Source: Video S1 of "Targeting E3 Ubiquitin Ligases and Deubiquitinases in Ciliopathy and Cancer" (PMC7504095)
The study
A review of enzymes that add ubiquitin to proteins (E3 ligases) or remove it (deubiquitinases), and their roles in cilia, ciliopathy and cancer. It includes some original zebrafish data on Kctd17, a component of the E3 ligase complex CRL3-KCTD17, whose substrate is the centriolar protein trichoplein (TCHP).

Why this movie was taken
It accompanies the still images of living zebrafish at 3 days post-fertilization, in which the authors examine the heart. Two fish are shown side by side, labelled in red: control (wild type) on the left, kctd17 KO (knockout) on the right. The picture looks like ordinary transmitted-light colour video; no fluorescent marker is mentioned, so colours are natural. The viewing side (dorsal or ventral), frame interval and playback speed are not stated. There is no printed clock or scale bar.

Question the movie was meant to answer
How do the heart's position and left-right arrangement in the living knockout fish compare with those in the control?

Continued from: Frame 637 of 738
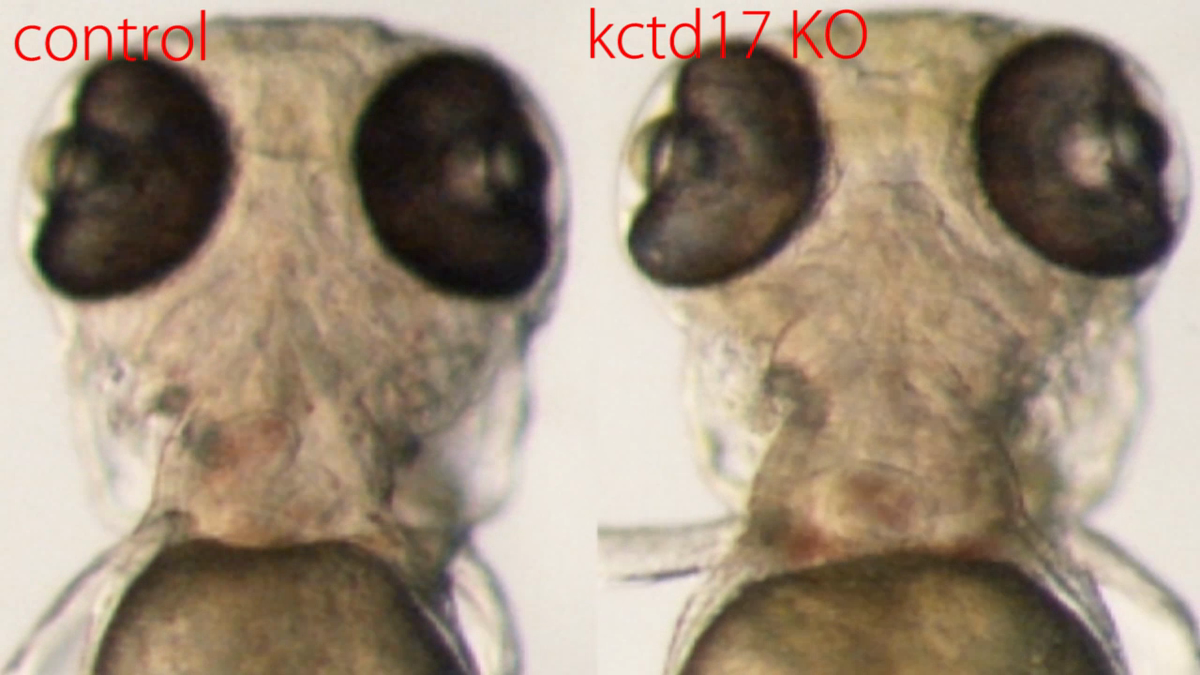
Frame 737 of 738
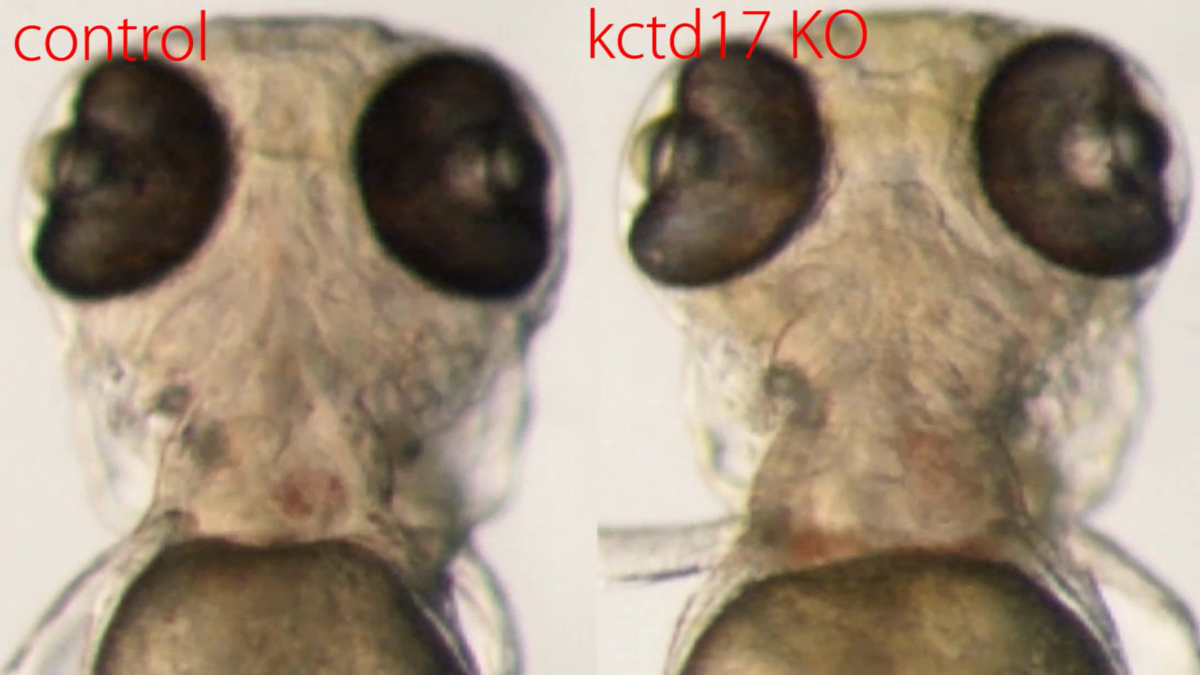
Both hearts finish the movie still on opposite sides and still pumping, now caught in opposite phases: the control's atrium is filled near the yolk, while the knockout's oval has just emptied into its headward ventricle across the midline. A difference of only about one frame per cycle, about 22.3 in the control and 23.4 in the knockout, has added up to roughly one and a half beats since they started in step.

The knockout's late atrial refill also lasts to the end. Its oval is half refilled about 13 frames after ventricular filling, or 56% of its cycle, against about 10 frames, or 47%, in the control. The slower beat alone would account for only about half a frame of that gap, so filling itself probably runs later, though the gap is smaller than the interval between successive camera images and shows only as an average over many beats.

Reversed looping, close to a mirror image of the control, remains the best reading. Stabilised trichoplein could have impaired cilia in Kupffer's vesicle, but neither is visible. Nor are the gut and liver, so this could be whole-body reversal or a change affecting the heart alone.

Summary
The larval zebrafish heart pumps through two chambers in series: atrial cardiomyocytes contract and fill the ventricle, which then ejects toward the gill arches while veins refill the atrium. In both larvae, red cells made this sequence visible. In the control, blood gathered near the yolk (frame 1), crossed into a headward ventricle on the opposite side (frames 13 and 143), cleared from it, and gathered again near the yolk (frames 19–23). In the knockout, blood left a near-central oval, probably the atrium, and entered a headward chamber on the side opposite the control's ventricle (frames 13 and 737). As each ventricle emptied, a streak of blood appeared at the throat midline, probably the outflow tract. Each heart kept its route to the end. The control filled its ventricle 33 times, about every 22.3 frames, and the knockout 32 times, about every 23.4, so hearts that began in step ended in opposite phases. No real time can be given. In other zebrafish work, cilia in Kupffer's vesicle set cardiac sidedness during somitogenesis, with jogging near 24 hours and looping near 36 (PMC3931453), so the movie shows an outcome, not the patterning event.

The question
Both hearts lie beneath the throat, just ahead of the yolk, but their left-right arrangement appears opposite. Assuming a ventral view, the control ventricle lies right of its atrium, the usual arrangement. The knockout ventricle lies left of its atrium, with nearly the same sideways separation, about a tenth of head width in each fish. This suggests reversed looping close to a mirror image. Frame 13 shows it best, because both ventricles are full at once; frames 13–23 show the transfer and return. The movie answers clearly that these two hearts differ, but only partly answers what losing Kctd17 does: it shows one fish per genotype, without chamber markers, visible cilia or other asymmetric organs.

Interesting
First, the knockout heart keeps sequential contraction and shows no obvious pericardial swelling, so pumping may tolerate reversed looping. I am fairly sure of the sequence, less so of normal output. High-speed imaging of labelled myocardium and red cells could measure stroke volume and backflow.

Second, blood persists along the yolk margin in the knockout, strongly on one side and faintly on the other, without a clear beat rhythm; the control shows only a small spot at one edge. This could mean altered venous inflow or congestion, but a different tilt could expose the same veins. Confidence is low. Endothelial and red-cell reporters in many matched larvae would test it.

Third, the knockout atrium refills late: it is half full about 13 frames after ventricular filling (56% of its cycle), against about 10 frames (47%) in the control. The difference recurs on average but is smaller than the spacing of camera images, and blood seen through more tissue could look later than it is. Stiffer or poorly supplied inflow would be one cause and chamber orientation another; fast imaging of labelled atrial walls could separate them. The seemingly long red phase just after frame 600 is not part of this: the knockout picture is held there while the control keeps moving, then resumes on schedule, so no failed beat was recorded.

